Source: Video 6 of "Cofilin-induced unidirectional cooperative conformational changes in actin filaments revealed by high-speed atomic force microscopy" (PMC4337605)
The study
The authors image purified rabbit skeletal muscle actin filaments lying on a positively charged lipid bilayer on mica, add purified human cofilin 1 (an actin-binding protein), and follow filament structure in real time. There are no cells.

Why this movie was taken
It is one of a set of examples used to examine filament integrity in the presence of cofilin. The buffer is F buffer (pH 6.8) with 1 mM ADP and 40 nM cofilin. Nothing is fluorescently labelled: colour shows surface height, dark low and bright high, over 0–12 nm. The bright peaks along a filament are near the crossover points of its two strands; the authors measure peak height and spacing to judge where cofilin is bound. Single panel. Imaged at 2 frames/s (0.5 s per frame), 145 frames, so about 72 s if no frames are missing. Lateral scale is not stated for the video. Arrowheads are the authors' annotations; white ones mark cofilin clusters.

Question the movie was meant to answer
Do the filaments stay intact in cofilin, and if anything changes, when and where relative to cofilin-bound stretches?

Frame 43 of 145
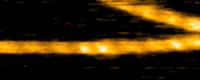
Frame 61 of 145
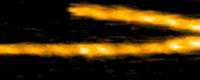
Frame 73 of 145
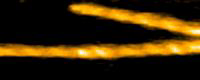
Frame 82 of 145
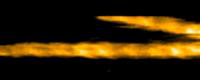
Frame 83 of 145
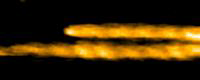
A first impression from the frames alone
The free-ended filament may have lost about one half helix at its tip while out of view. My notes called the reach unchanged, but the full sheets suggest otherwise. In frames 25-38 the tip lies about seven pair-spacings from this filament's tall field-edge peak and well beyond the paired peaks of the crossing filament. In frames 61-83 it lies about six pair-spacings away. The edge peak keeps roughly its place relative to the crossing filament, which argues against drift or axial sliding, and the small change in angle cannot account for the difference. The near-tip tall peak sat about one pair-spacing behind the tip at the start, and in frame 83 a tall peak sits almost at the very end. Loss of the segment just outside that peak would explain both changes. If the peak is a few bound cofilins, this would be a fourth break, placed like the one beside the paired peaks. Reach is stable before and after, which favours one event over steady shortening, but the tip was blurred or outside the field for much of the interval. About ten to twelve subunits lost one by one over 10 s cannot be excluded.

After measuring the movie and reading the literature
Filament end lost one half-turn, unseen
In one actin filament, a loose end that swung out of view came back about 35 nm (roughly one half helix) closer to its own repeating bumps and without its tall near-tip peak; the change itself was not seen and its cause is untested.

What could not be tested comes first: the tip was out of view or blurred for most of frames 43-60, so no break or fragment was seen, and nothing identifies cofilin on this filament except height. This is one event in one filament.

The first reader suspected that the loose upper filament came back shorter. The pixels agree. I traced its contour and measured the tip against the filament's own helical crossovers. It lay 100.7 +/- 1.0 px away in frames 1-39 and 78.1 +/- 1.4 px in frames 61-86, without overlap. The 22.6 px difference is about nine tenths of a half helix, or 35 nm and 12-13 subunits by the scale bar in Figure 6A. The tip did not creep before or after. The old end is still there at frame 42 and the short one at frame 61, at most 9.5 s apart.

The hardest rival geometrically is a slip by one repeat. Crossovers look alike, and more post-gap frames favoured the backward match than the forward one, 15 against 11. Smoothed tracking shows only a few pixels of movement, but it would miss a whole-repeat jump at the kink seen in frames 39-42. What speaks against slip is that the tall edge peak stays while the tall near-tip peak does not appear where a slip would put it. I keep slip at 0.13.

That near-tip peak stood 18-20 px behind the old tip. Extrapolated, it would sit about 2 px beyond the new one. The end is plain in frames 61-81 and bright only in frames 83-86. A cut through or just inside the peak fits better than one just outside it. If the peak is a single bound patch, it is shorter than the clusters the authors think sever efficiently, which counts against cofilin severing.

A single break is my best account, at 0.60. Gradual loss needs only 1.3 subunits/s, within rates published for high ADF, but must start and stop unseen. Probe force is untested.

No other opened movie repeats the event (0 of 4). Video 11 at 10 nM cofilin shows a related jump of two half helices at one end; one 40 nM and one no-cofilin filament showed none, with noisy lengths.

The paper reports two breaks here, both on the other filament. Fragments leaving filament ends with cofilin are already described. This is a real, unreported, ordinary example.

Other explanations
1) Gradual end loss within the gap (about 0.22). FOR: only about 1.3 subunits/s is needed; human ADF raises pointed-end loss from 0.17 to at most 3.72 subunits/s, but at 5 uM ADF and pH 7.8 (PMC5505869); a Video 11 end retreats fast and unevenly. AGAINST: no measurable shortening in about 19 s before or 12 s after, so it would have to start and stop unseen.
2) Slip, or break and rejoin, by about one half helix at the kink at x=183-187 in frames 39-42 (about 0.13). FOR: the kink is visible; the crossover pattern repeats, and 15 of the 26 post-gap frames fitted a backward shift (at the search limit of -12 px) as the best match, against 11 for a forward shift of 8-11 px; tracking cannot see a whole-period jump across frames 40-42. AGAINST: it needs the edge peak to be replaced and the near-tip tall peak (expected about 109-112 px) to vanish at the same time; observed there 149-154; the loss misses a whole period by about 2-3 px. 
3) Probe force or whipping as the trigger (compatible with the best explanation; about 0.3 as main trigger; untested). FOR: the window opens with a violent swing at frame 42. AGAINST: swings or blur in frames 5-6, 29 and 37 left the length unchanged. 
4) Pure projection, scan or field-shift artefact (below 0.03). AGAINST: own-crossover registration, and frames 83-86, nearly flat and still short.

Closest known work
Nearest: PMC4337605 (opened, source): severing in or beside short cofilin clusters in the same preparation; the loss at this free end is not described. PMC9252579 (opened): says fragments dissociate from actin filament ends in vitro with cofilin and co-factors (citing Wioland 2017, Kueh 2008 and others, not opened) and models severing near barbed ends; it is a model, without half-helix resolution. What is left as new is only one AFM example with the size measured against the filament's own crossovers. PMC10638096 (opened): bursting loss of long stretches from ends with cofilin, coronin and AIP1. PMC5505869 (opened): ADF severing and faster end depolymerisation. PMC7961102 (opened): cofilin boundary severing, simulations. PMC11296705 (opened): later AFM work by the same line; passages read concern boundary severing.

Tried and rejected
Single-frame cross-correlation was ambiguous by one period, with 15 of 26 post-gap frames hitting the search limit on the backward branch. Tracking three crossovers gave a consistent branch but is blind to a whole-period jump at frames 40-42. A fourth crossover (96 px) jumped to its neighbour and was dropped. Frames 43-60 cannot date the loss. Video 11 lengths are threshold-based and noisy, and many frames failed segmentation. Not checked: the nature of the fast right-end retreat in Video 11; probe force; filament polarity.

